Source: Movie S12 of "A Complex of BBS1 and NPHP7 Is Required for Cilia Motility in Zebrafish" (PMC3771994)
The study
BBS1 and NPHP7 (GLIS2, a transcription factor) belong to two gene families linked to human cilia-related diseases. The authors inject one-cell zebrafish embryos with morpholinos to knock down bbs1, nphp7.2 or both, then examine embryo development, the kidney tubule, and the structure and movement of cilia.

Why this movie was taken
It is one of three nasal pit recordings (control, bbs1 morphant, nphp7.2 morphant). This embryo received nphp7.2 morpholino at 0.2 mM; the methods say all morpholinos were co-injected with p53 morpholino. It is a single greyscale view by ordinary high-speed videomicroscopy (63× water immersion lens), with no fluorescent marker. Embryos were PTU-treated to suppress pigment and put in tricaine. Age is given as 72 hpf in the results but 55 hpf in the methods. Acquisition was 250 frames per second, replayed at 30, so 250 frames would cover about 1 s. Cyan arrows in the first frame mark the border of the nasal pit. No scale bar or clock is visible in the frames supplied.

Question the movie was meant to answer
What movement, if any, do the cilia of the nasal pit show in this embryo, and where?

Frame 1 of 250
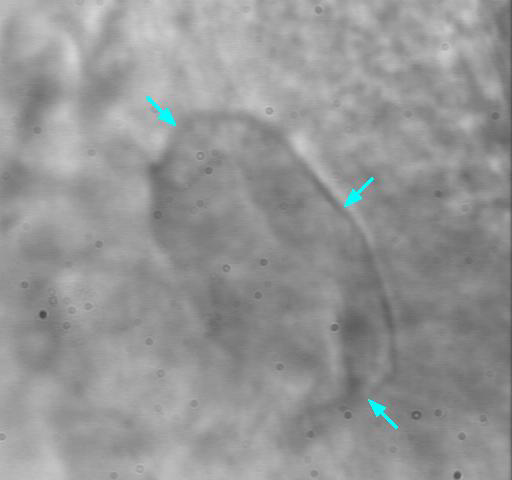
The nasal pit of this zebrafish embryo is a cup of olfactory epithelium open to the water, and its curved rim stands out here by differences in refraction, with arrows marking the border. In zebrafish generally, multiciliated cells concentrated toward the rim carry tufts of motile cilia, whose dynein-driven beating at roughly 20 Hz or more draws water and odorants across the pit and clears it. Olfactory sensory neurons, deeper in the cup, bear cilia that detect odours and are not the main drivers of flow.

This embryo received nphp7.2 morpholino. NPHP7/GLIS2 is a transcription factor, so any ciliary effect could be indirect, through genes needed to build or power cilia or through the fate of the cells bearing them. At 250 frames per second, a 20 Hz beat would span about 12 frames, so the recording can separate coordinated strokes from weak, irregular or absent movement.

For now the pit is intact in outline, with a smooth, continuous edge along much of its rim and soft grey tissue within. I cannot resolve individual cilia against that edge; they may be short, sparse, out of focus or simply low in contrast. A single frame cannot show beating, so motility remains open.

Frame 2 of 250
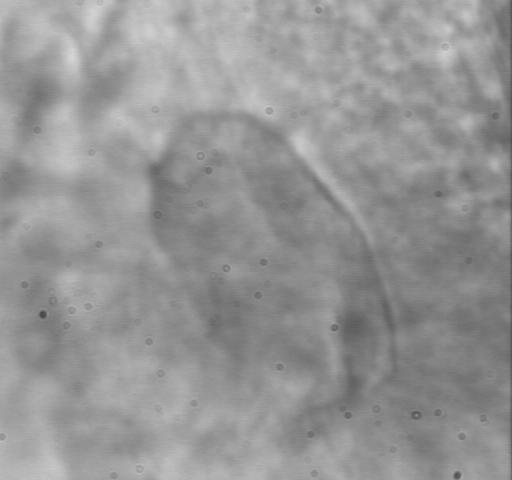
The nasal pit epithelium holds its shape over this step of about 4 ms, but one spot inside the curved end of the rim has already changed slightly. There a faint pale patch next to the epithelium shifts a little, by more than the surrounding flicker, while the long flank and the inner folds of tissue keep their place. With the arrows gone, the rim beneath them proves equally smooth, with no fringe of cilia that I can resolve.

One step this short says little about motility. A cilium beating at 20 Hz would complete only about a twelfth of its cycle in this time, so a slow recovery stroke, or a beat slightly out of focus, could pass unnoticed. Still tissue is also expected under tricaine, which blocks voltage-gated sodium channels and so quiets nerve and muscle; dynein-driven beating does not depend on those channels, so paralysis alone should not stop the cilia. A dozen or more further frames are needed to separate immotile or missing cilia from ones caught between strokes.

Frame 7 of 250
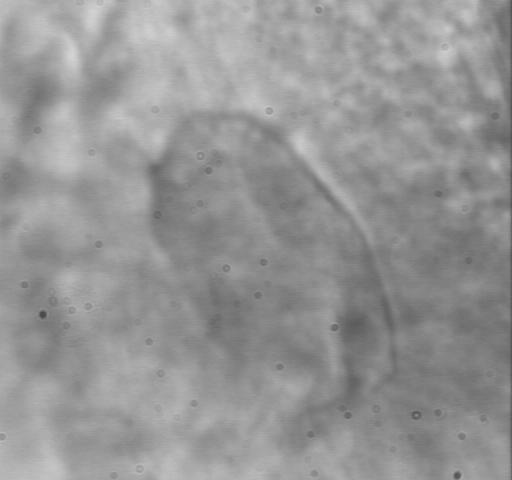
A small group of cilia is probably moving inside the curved end of the nasal pit during these 20 ms. A pale patch against the epithelium there changes place and shape at each step, settling close under the rim by the end, while the rim itself stays put. The tissue differs from frame to frame well beyond the flicker of the surrounding field, and only locally, so noise is an unlikely cause. A tuft bending through the focal plane would refract light in this way, although I cannot resolve a shaft.

A second, fainter change lies at the opposite end of the border, near the lowest of the arrows seen at the start. It is too weak to give a form or direction.

The long flank between these two places shows nothing: no tuft bends into the cavity. Twenty milliseconds is about two-fifths of a cycle at 20 Hz, long enough for a vigorous tuft in focus to change its angle noticeably, so cilia there are more likely absent, still or out of focus than merely caught between strokes.

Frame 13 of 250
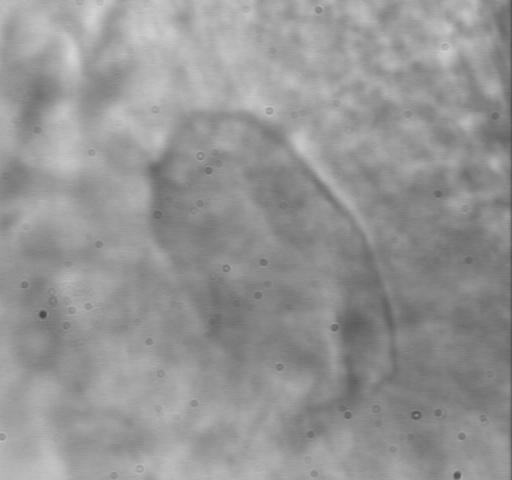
The tuft at the curved end of the nasal pit completes a stroke. At about 32 ms a pale patch stands brightest just under the rim; over the next three or four frames it moves away from the rim toward the interior of the pit and fades, and by about 44 to 48 ms it has gone. The neighbouring rim does not move with it. Displacement away from the epithelium within some 15 ms, followed by disappearance, suits attached cilia bending through the focal plane. A particle carried by flow would have drifted on, and tissue could not change shape so fast.

This implies that at least some cilia in this nphp7.2 morphant were built and have working dynein motors. One stroke gives no frequency, and whether it is the effective or the recovery stroke cannot be told.

The long flank and the inner epithelial fold beside it stay still over the first 48 ms, roughly one full cycle at 20 Hz, so large in-focus strokes look unlikely there. A slower beat, or cilia above or below focus, remains possible.

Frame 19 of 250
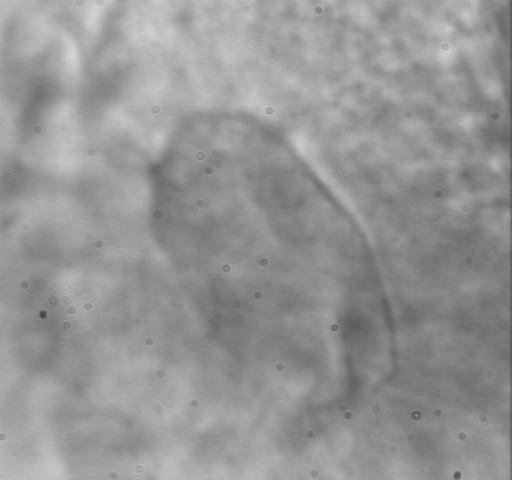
The tuft at the curved end of the nasal pit is between strokes over these 24 ms. No strong pale patch forms under the rim; only weak changes in contrast remain there, smaller than during the stroke just before but still above the flicker of the surrounding field. That would fit cilia returning slowly, or lying out of the focal plane, while they wait for the next stroke. Faint movement also continues at the opposite end of the border.

Since the stroke at about 32 ms, some 40 ms have passed without another. A tuft beating at 25 Hz, as in larval noses in other work (PMC9940908), would have been due again, so this one is probably slower or irregular.

The long flank of the rim stays smooth and fixed, now about 72 ms into the recording, and the tissue beside it varies only as much as neighbouring frames flicker. Water flow cannot be judged: the small ringed spots hold the same positions over tissue and cavity alike, so they are probably dirt in the optics rather than particles stalled in the pit.

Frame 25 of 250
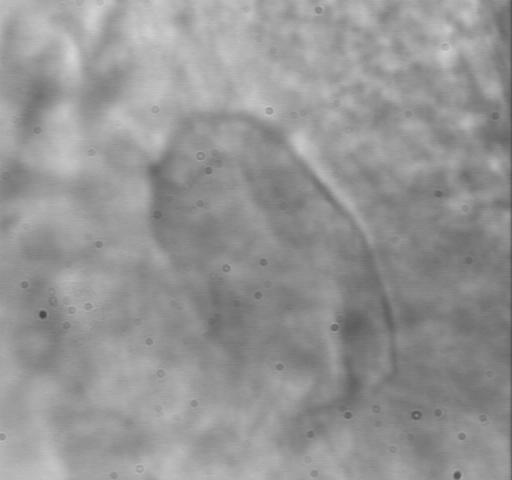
The tuft at the curved end of the nasal pit stays in the quiet part of its cycle through about 96 ms of recording. Change there is the smallest so far, yet still slightly above that of still tissue, and toward the end a faint pale line begins to stand up between the inner fold and the rim. This is probably the edge of the tuft coming back into the focal plane before another stroke. Since the last stroke, at about 32 ms, more than 60 ms have passed, so the interval between strokes is already longer than a 20 Hz beat would allow.

The corner of the closed end and the long flank keep their outline, with no stroke and return. The stillness of the flank would fit cilia that are missing, too short, out of focus, or present but unable to bend, for example if their dynein motors were not properly assembled. Unlabelled light cannot separate these, because no ciliary shafts are resolved there; staining axonemes for acetylated tubulin would.

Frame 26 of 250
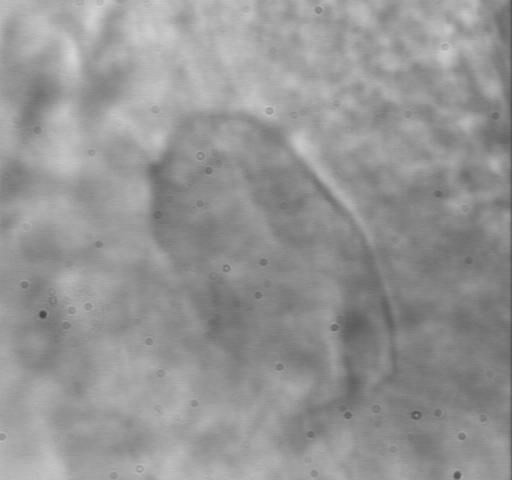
The nasal pit did not visibly change over this 4 ms step. Along the upper flank, the rim and the pale band just outside it keep the same course and width, and the inner epithelial fold facing them stays in place. The pale band is probably light refracted at the curved epithelial edge rather than a bundle of cilia, since it neither bends nor splays.

The tuft at the curved end also shows no change beyond the usual flicker between frames, as expected if it is still between strokes; a step this short is under a tenth of even a 20 Hz cycle. The tissue is steady enough for a large, in-focus stroke along the flank not to be hidden by embryo movement. Small-amplitude beating there, or cilia outside the focal plane, could still escape notice.

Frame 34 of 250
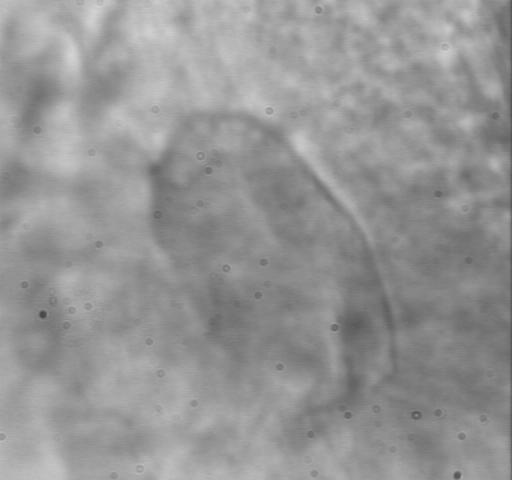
The tuft at the curved end of the nasal pit begins a second stroke. From about 120 ms small pale patches gather under the rim and brighten, and by 132 ms they form one strong patch with a darker area on its inner side, in the same place as at about 32 ms. The rim beside it does not move. A return to the same site after roughly 100 ms shows that this is a repeated beat of attached cilia rather than passing debris or noise.

Two strokes about 100 ms apart would mean a rate near 10 Hz, slower than the 20 Hz or more expected in larval noses. One interval is too little to fix a frequency, and tricaine, temperature and age could all slow a beat, so it cannot be assigned to NPHP7 loss.

The flank of the rim and the pale border of the inner fold facing it again hold their shape and spacing, and nothing sweeps between them. A slow beat there, at 10 Hz like the tuft's, should have shown by now; missing, short, immotile or out-of-focus cilia still fit.

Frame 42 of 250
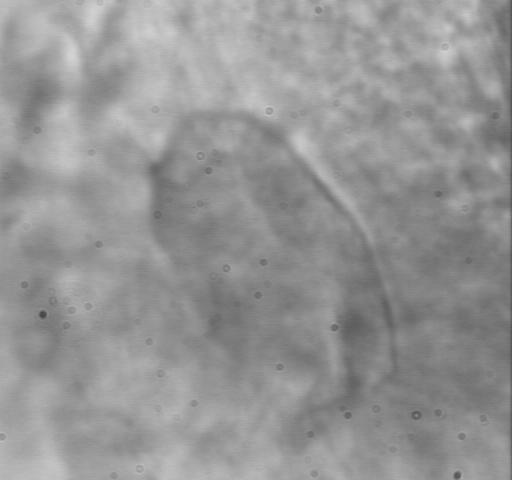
The tuft at the curved end of the nasal pit finishes its second stroke. The pale patch under the rim is strongest at about 132 to 148 ms, with a dark area on its inner side, then moves away from the rim and breaks up, and by about 160 ms it has gone. The row of small pale patches along the curved rim is rearranged at the same time, so cilia beside the main tuft probably move too. The rim keeps its course.

This repeats the earlier stroke: bright at the epithelium, displaced inward, gone within about 25 ms. The peaks, at about 32 and 136 ms, are 104 ms apart, close to 10 Hz. The repetition in place and direction makes beating cilia much the best explanation, although I still cannot follow a single shaft.

The long flank stays fixed over these 32 ms, and the record now spans about 164 ms, enough for more than one cycle at the tuft's own rate. Movement at the opposite end of the border remains faint. Motility in this pit is therefore local, not spread along the whole edge.

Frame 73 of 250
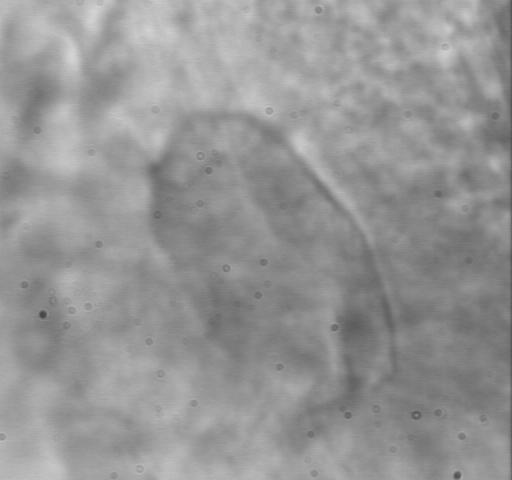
Cilia at the curved end of the nasal pit keep beating, but the next stroke comes late. After the stroke at about 136 ms the tuft is quiet; a thin curved contour then stands up between the upper end of the inner fold and the rim, and a pale patch flares under the rim at about 280 ms. The gap of some 144 ms against 104 ms before suggests a slow or uneven rhythm, or a weak stroke missed between them.

The contour and the patch occupy the same small area at different moments, so they are probably two positions of one tuft within its cycle: upright or returning when the contour shows, bent when the patch shows. Tissue remodelling would not come and go this quickly.

The opposite end of the border also varies more than still tissue, without a form I can follow. The long flank remains still after about 288 ms, more than two of the tuft's cycles. Some cilia were thus built and can move despite the nphp7.2 morpholino.

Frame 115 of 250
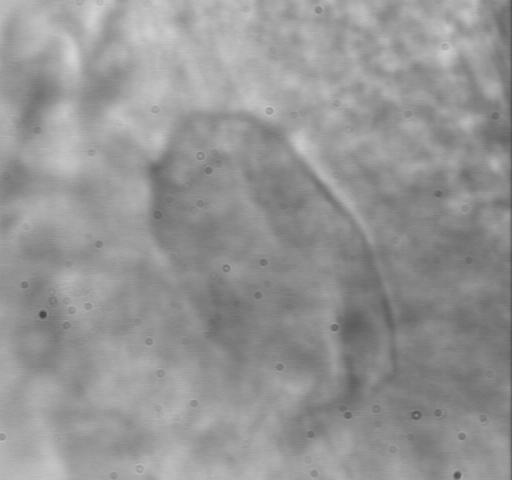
Cilia at the curved end of the nasal pit beat through another full cycle. The contour joining the inner fold to the rim is distinct at about 360 ms; a pale patch then flares under the rim, peaks at about 392 ms and moves toward the pit interior within some 20 ms; after a quiet spell the contour stands up again by 448 to 456 ms. The order of contour, patch, inward sweep and pause suggests a tuft that bends quickly and returns more slowly. The neighbouring rim stays put, so whole-embryo movement does not explain it.

This stroke follows the previous one by 112 ms, and the contour recurs after about 96 ms, so the beat is near 9 to 10 Hz; the fainter changes between are phases of that cycle rather than extra strokes. The upper edge of the inner fold, which changes with it, is probably partly the tuft itself.

Weaker movement persists at the opposite end of the border, while the long flank is unchanged. Dynein-powered axonemes were therefore assembled in parts of this morphant's pit, although reduced cilia number, length or amplitude remains possible.

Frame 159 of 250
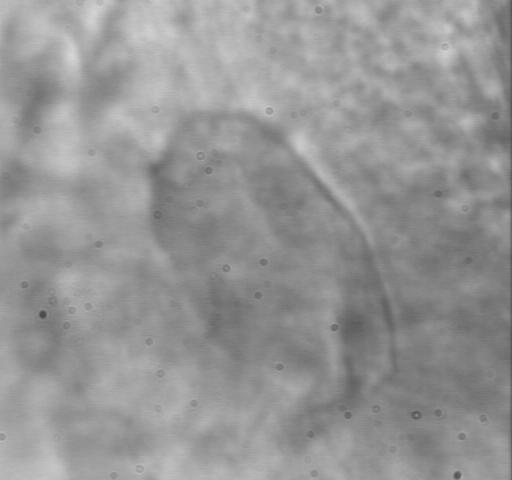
Cilia at the curved end of the nasal pit keep beating at a steady rate. Pale patches flare under the rim at about 508 and 608 ms and each is displaced toward the pit interior, with the curved contour between the inner fold and the rim standing out in the interval, most sharply near 548 ms. The rim beside them does not move.

The last three gaps between strokes are 112, 116 and 100 ms, or about 9 Hz. The movement stays confined to the tuft and repeats the same path. Compression or sensor flicker would not travel away from the epithelium each time, so beating cilia are by far the better reading.

The opposite end of the border varies more weakly. The long flank stays still, so the beating is patchy rather than spread along the rim. Single shafts are not resolved, so stroke amplitude cannot be measured, and neither slowing nor loss of beating elsewhere can be attributed to NPHP7 on this interval alone.

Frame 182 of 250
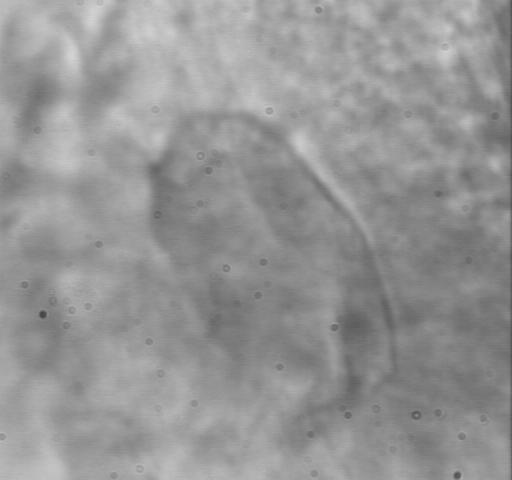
The tuft at the curved end of the nasal pit makes one more stroke in these 92 ms. The area under the rim is quiet or shows only the softer contour at first, then a pale patch builds from about 700 ms and is strong at 708 to 724 ms, with the rim beside it holding its course. The soft views at 632 and 648 ms fall between strokes and do not break the rhythm: this stroke comes about 112 ms after the one at 608 ms, again near 9 Hz.

Small patches farther along the curved rim change as well, so more than one tuft probably takes part, perhaps not in step. In larval noses, neighbouring patches of cilia also beat at slightly different rates (PMC9940908).

The opposite end of the border still moves faintly, and the long flank stays still. The pit thus keeps the same pattern: local, repeated beating at the curved end, weak movement at the far end, and none detected between them.

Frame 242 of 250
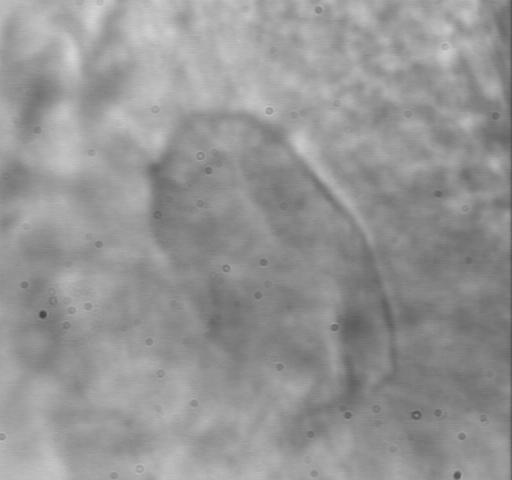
Cilia at the curved end of the nasal pit continue to beat, with two strokes in these 240 ms. Pale patches flare under the rim at about 844 ms, rather weakly, and at about 956 ms, each moving toward the pit interior, while the contour linking the inner fold to the rim is clear between them at 880 to 892 ms. The rim itself holds its course.

These strokes follow the one at 720 ms by 124 and 112 ms, so the rhythm stays near 8 to 9 Hz. Strength varies from stroke to stroke, which could mean an uneven bend or a tuft that tilts partly out of focus.

The opposite end of the border also moves, more faintly. The long flank between has shown no stroke in almost a second, about eight of the tuft's cycles, so cilia there are absent, immotile, out of focus or moving too little to resolve. The beating argues against complete ciliary paralysis in this morphant; its loss along the rest of the rim can be judged only against a control.

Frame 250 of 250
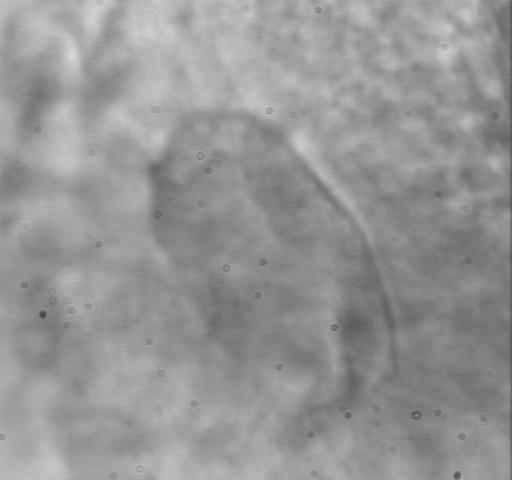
The tuft at the curved end of the nasal pit finishes a stroke and resets as the recording ends. The pale patch that flared at about 956 ms moves away from the rim and is gone by about 980 ms, and a curved contour then extends the inner fold toward the rim, clear by 992 to 996 ms. The neighbouring rim keeps its course. In earlier cycles the same contour came shortly before the next stroke, so the cilia are probably returning to their starting position.

Over the full second this tuft made nine strokes, on average about 115 ms apart, or 8 to 9 Hz, with gaps of 100 to 144 ms. That is a recognisable but somewhat uneven beat.

The long flank shows no stroke over the same second, and the opposite end only weak movement. This morphant's pit therefore keeps beating cilia in limited stretches of its border, which rules out complete paralysis; a control is needed to judge what NPHP7 loss changed.

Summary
The zebrafish nasal pit is a cup of olfactory epithelium. In larvae at 4 days, multiciliated cells line its rim, mostly on the lateral side, and beat in patches, with example rates near 25 Hz (PMC9940908). In this nphp7.2 morphant the pit kept its shape for the whole second, and only parts of its border moved.

At the curved end, a ciliary tuft beat throughout. A pale patch flared under the rim and was displaced toward the pit interior nine times, at about 32, 136, 280, 392, 508, 608, 720, 844 and 956 ms. The curved contour between the rim and the inner fold, clear near 360, 456, 548, 880 to 892 and 992 to 996 ms, is probably the same tuft in another part of its cycle. The mean gap was about 115 ms, or 8 to 9 Hz. The opposite, open end also moved, more weakly, at roughly 9 to 11 Hz. The kymograph line only crosses the edge of that area, and the movement is too faint to stand out in it by eye. The long flank between the two ends stayed at the level of still tissue. The embryo quivered by less than a pixel, near 11 Hz, but this was shared by all the tissue and does not explain the local strokes.

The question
The movie answers the question: cilia move in two stretches of the border, strongly at the curved end and weakly at the open end, and no movement is detected along the long flank (frames 2 to 250). Moving stretches make up a little under half of the traced in-focus border. In the control recording, the outer border beats along its whole length, mostly at 14 to 17 Hz, with fluctuations several times stronger. The bbs1 morphant also keeps movement only in focal areas. Motility here is therefore patchy, and the main tuft is slower than in the control.

This is one embryo, and its view and focus differ from the control's. Individual cilia are not resolved, so stillness along the flank cannot separate missing or short cilia from immotile or out-of-focus ones. The comparison fits impaired motility after nphp7.2 knockdown but cannot prove the cause.

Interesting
1. Beating survives at the two ends of the border but not between them. Cells there might have escaped knockdown or matured earlier, or the flank might be seen at an unfavourable focal depth. I am confident of the pattern, not of its cause. Focal series at 250 frames per second, followed by acetylated-tubulin staining of the same pit, would test this.

2. The pit has a smooth, well-formed rim although no ciliary fringe is resolved along the flank, where the control has a dense one. Shaping of the epithelium may therefore depend less on NPHP7 than ciliation or motility does. Counting foxj1-expressing cells and measuring axonemes would separate cell-fate, assembly and motor defects. Stage-matched embryos are needed because the reported ages differ.

3. The tuft beats at 8 to 9 Hz with gaps from 100 to 144 ms. Fewer cilia per tuft, weaker hydrodynamic coupling to missing neighbours, or partly assembled dynein motors could each slow or unsettle a beat; this is a guess. Tracer beads would show whether such patches still drive flow, and rescue with morpholino-resistant nphp7.2 mRNA would test specificity.

